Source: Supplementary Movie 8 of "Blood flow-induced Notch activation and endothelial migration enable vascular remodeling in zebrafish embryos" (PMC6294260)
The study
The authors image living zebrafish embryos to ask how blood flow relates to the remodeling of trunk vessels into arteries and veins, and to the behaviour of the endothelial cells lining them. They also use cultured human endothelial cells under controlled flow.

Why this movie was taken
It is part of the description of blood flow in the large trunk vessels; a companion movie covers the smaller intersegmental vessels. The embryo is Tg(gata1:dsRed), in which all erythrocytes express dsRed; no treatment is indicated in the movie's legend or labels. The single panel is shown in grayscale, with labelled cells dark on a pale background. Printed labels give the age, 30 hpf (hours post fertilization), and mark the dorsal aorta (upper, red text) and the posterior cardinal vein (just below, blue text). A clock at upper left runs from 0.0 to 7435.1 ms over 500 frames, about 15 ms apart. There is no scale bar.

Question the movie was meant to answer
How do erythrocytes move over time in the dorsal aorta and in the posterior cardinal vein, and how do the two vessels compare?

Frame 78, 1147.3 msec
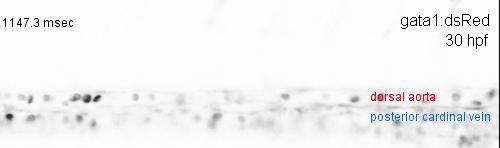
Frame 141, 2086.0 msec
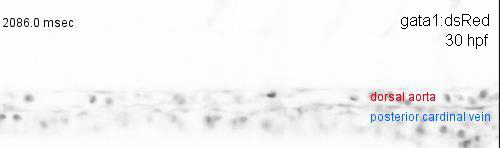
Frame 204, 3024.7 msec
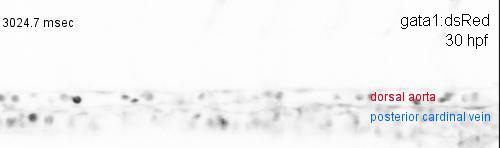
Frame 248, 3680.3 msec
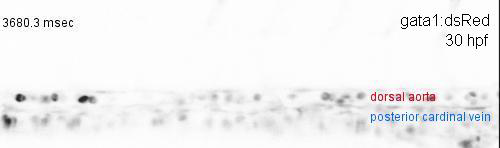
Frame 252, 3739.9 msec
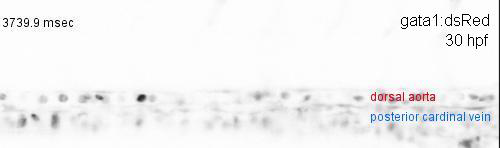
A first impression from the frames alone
Erythrocytes collect and pause in a ventral pocket, then leave one after another into the vein. Seen: a small dark group appears by about 625 ms and barely moves for roughly half a second. A very dark cell and then paler ones rise out from about 1180 ms and speed up on joining the vein. The pocket is sparse near 3025 ms and dense again by 3680 ms. Inference: this could be a side pocket of slow recirculation, a tributary inlet from the developing caudal venous network, or a place where cells briefly adhere. Blood residence time in the vein would then vary strongly over a few cell diameters, exposing neighbouring endothelium to very different shear.

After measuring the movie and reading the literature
Blood cells pause before entering the trunk vein
In one 30-hour zebrafish embryo, red blood cells repeatedly collect for about a third of a second to a second at a small spot just below the main trunk vein, then move up into the vein and speed up.

The tests that would settle what this site is (endothelial label, depth, a wider field) cannot be run on this movie, and no other movie opened shows the place at this speed. What follows describes one site in one embryo over 7.4 seconds.

The observation stands. Just below the tailward end of the posterior cardinal vein, labelled erythrocytes gather at a small spot, wait and leave headward. Six of 11 above-threshold runs last 0.3 to 0.9 s, including the sparse moment at 3025 ms and the dense one at 3680 ms that the first reader cited. With one detector used everywhere, the longest dark run is 1073 ms at the spot, 45 to 149 ms at five sites farther along the vein and about 100 ms or less in the aorta. These are times for which the spot is occupied; one cell's residence was not measured, because tracking joined neighbours. Drift is at most 0.15 pixel and more distant fixed features do not follow the signal, although the adjoining fixed spot does (r = 0.49), probably by spill-over. Two dark dots beside the spot never move and are not waiting cells.

An inlet is the better reading, but not a proven one. Darkness at the lower edge or lower right precedes filling in 7 of 10 onsets; in 3 of 10 it does not, and one group darkens in place. Of 12 departures, 9 can be followed by eye past the neck and 2 more on the kymograph. An automated path test did not confirm this: 3 of 12 ranked high and 4 fell below the median, against a null that includes other passing cells. Cells speed up from the neck into the vein, although the slope estimates are irregular at the pocket and at the far end. Other cells stream past while the spot is full.

Why cells wait is untested. Slow flow with brief contact is my inference. Cells at the neck are no narrower than beyond it, which speaks against a tight gate. Adhesion or late release from a blood-forming site remains open. Departures show no detectable link to the heartbeat (p = 0.59, n = 12), which is too few to claim independence. Unequal shear on neighbouring endothelium was not measured.

I did not find the behaviour in the source paper; its plot for this experiment shows averaged velocities (Fig. 4a). Supplementary Figs. 1 and 3 do not show it. The nearest work opened, PMC5054008, already describes single red cells attaching, rolling and hanging on pillars in the tail plexus at 32 hours. What remains new is the location and the repeated filling, in one embryo: a modest new case of known behaviour.

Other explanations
1. Blind pocket with recirculation (about 10%). Against: entry from the edge in 7 of 10 onsets; no circulating path seen. For: the far side is outside the field and 3 of 10 onsets show no lateral entry.
2. Specific adhesion, or late release of primitive erythrocytes from a blood-forming site (about 20% as main cause). For: variable waits, one stop on the vein floor, fixed labelled spots beside the site. Against: moving cells are seen to arrive and leave; adhesion untested.
3. Narrow opening forcing single file (about 15%). For: elongated cells at f115, f147, f478. Against: median minor axis 6.4 px at the neck versus 6.5 px just beyond and 7.3 px downstream (69, 108 and 131 detections).
4. Separate vessel at another depth that never joins (about 5%). Against: cells followed from site to vein; the projection cannot fully exclude it.
5. Focus change, drift or repeated frames as the whole cause (below 3%). Against: checks. Depth movement of individual cells is likely in bout 41.
6. Heartbeat-timed release: not demonstrated, not excluded (R = 0.21, n = 12, Rayleigh p = 0.59).

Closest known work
PMC5054008 (opened), nearest: caudal vein plexus of living zebrafish at 32 hpf plus simulation; single red cells attach to the wall and roll, or bend and hang on pillars, then flow away; inlet velocity up to 60 um/s. Same: erythrocytes briefly held in slow tail veins at nearly the same age. Differs: two single-cell cases over tens of ms, with pillars; no repeated collection where cells enter the PCV. What is left as new: only the location and the repeated 0.3-0.9 s occupancy in one embryo.
PMC8318303 (passages opened): different red cell velocities in adjoining caudal vein branches during pruning from 48 hpf; no pausing in the passages read.
PMC10706262 (passages opened): pillars in the caudal plexus with fli1a:eGFP/gata1:dsRed; anatomical context.
PMC11480766 and PMC13351919 (not opened, search abstracts): red cell lingering at bifurcations in a microfluidic model and in mammalian arterioles; same kind of delay, different site.

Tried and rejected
Focus/drift/duplicate frames as cause (rejected). Heartbeat-gated release (Rayleigh p = 0.59, n = 12, a check: no support, low power; my earlier wording 'independent of the heartbeat' is withdrawn). Narrow neck deforming cells (no width difference). Automated path test of exits (inconclusive, 3 of 12 high, 4 of 12 below median). Automated per-cell tracking (links joined different cells in the pocket; not used, so single-cell residence time is unmeasured). Repeat in Movies 1 and 7 (unsuitable).

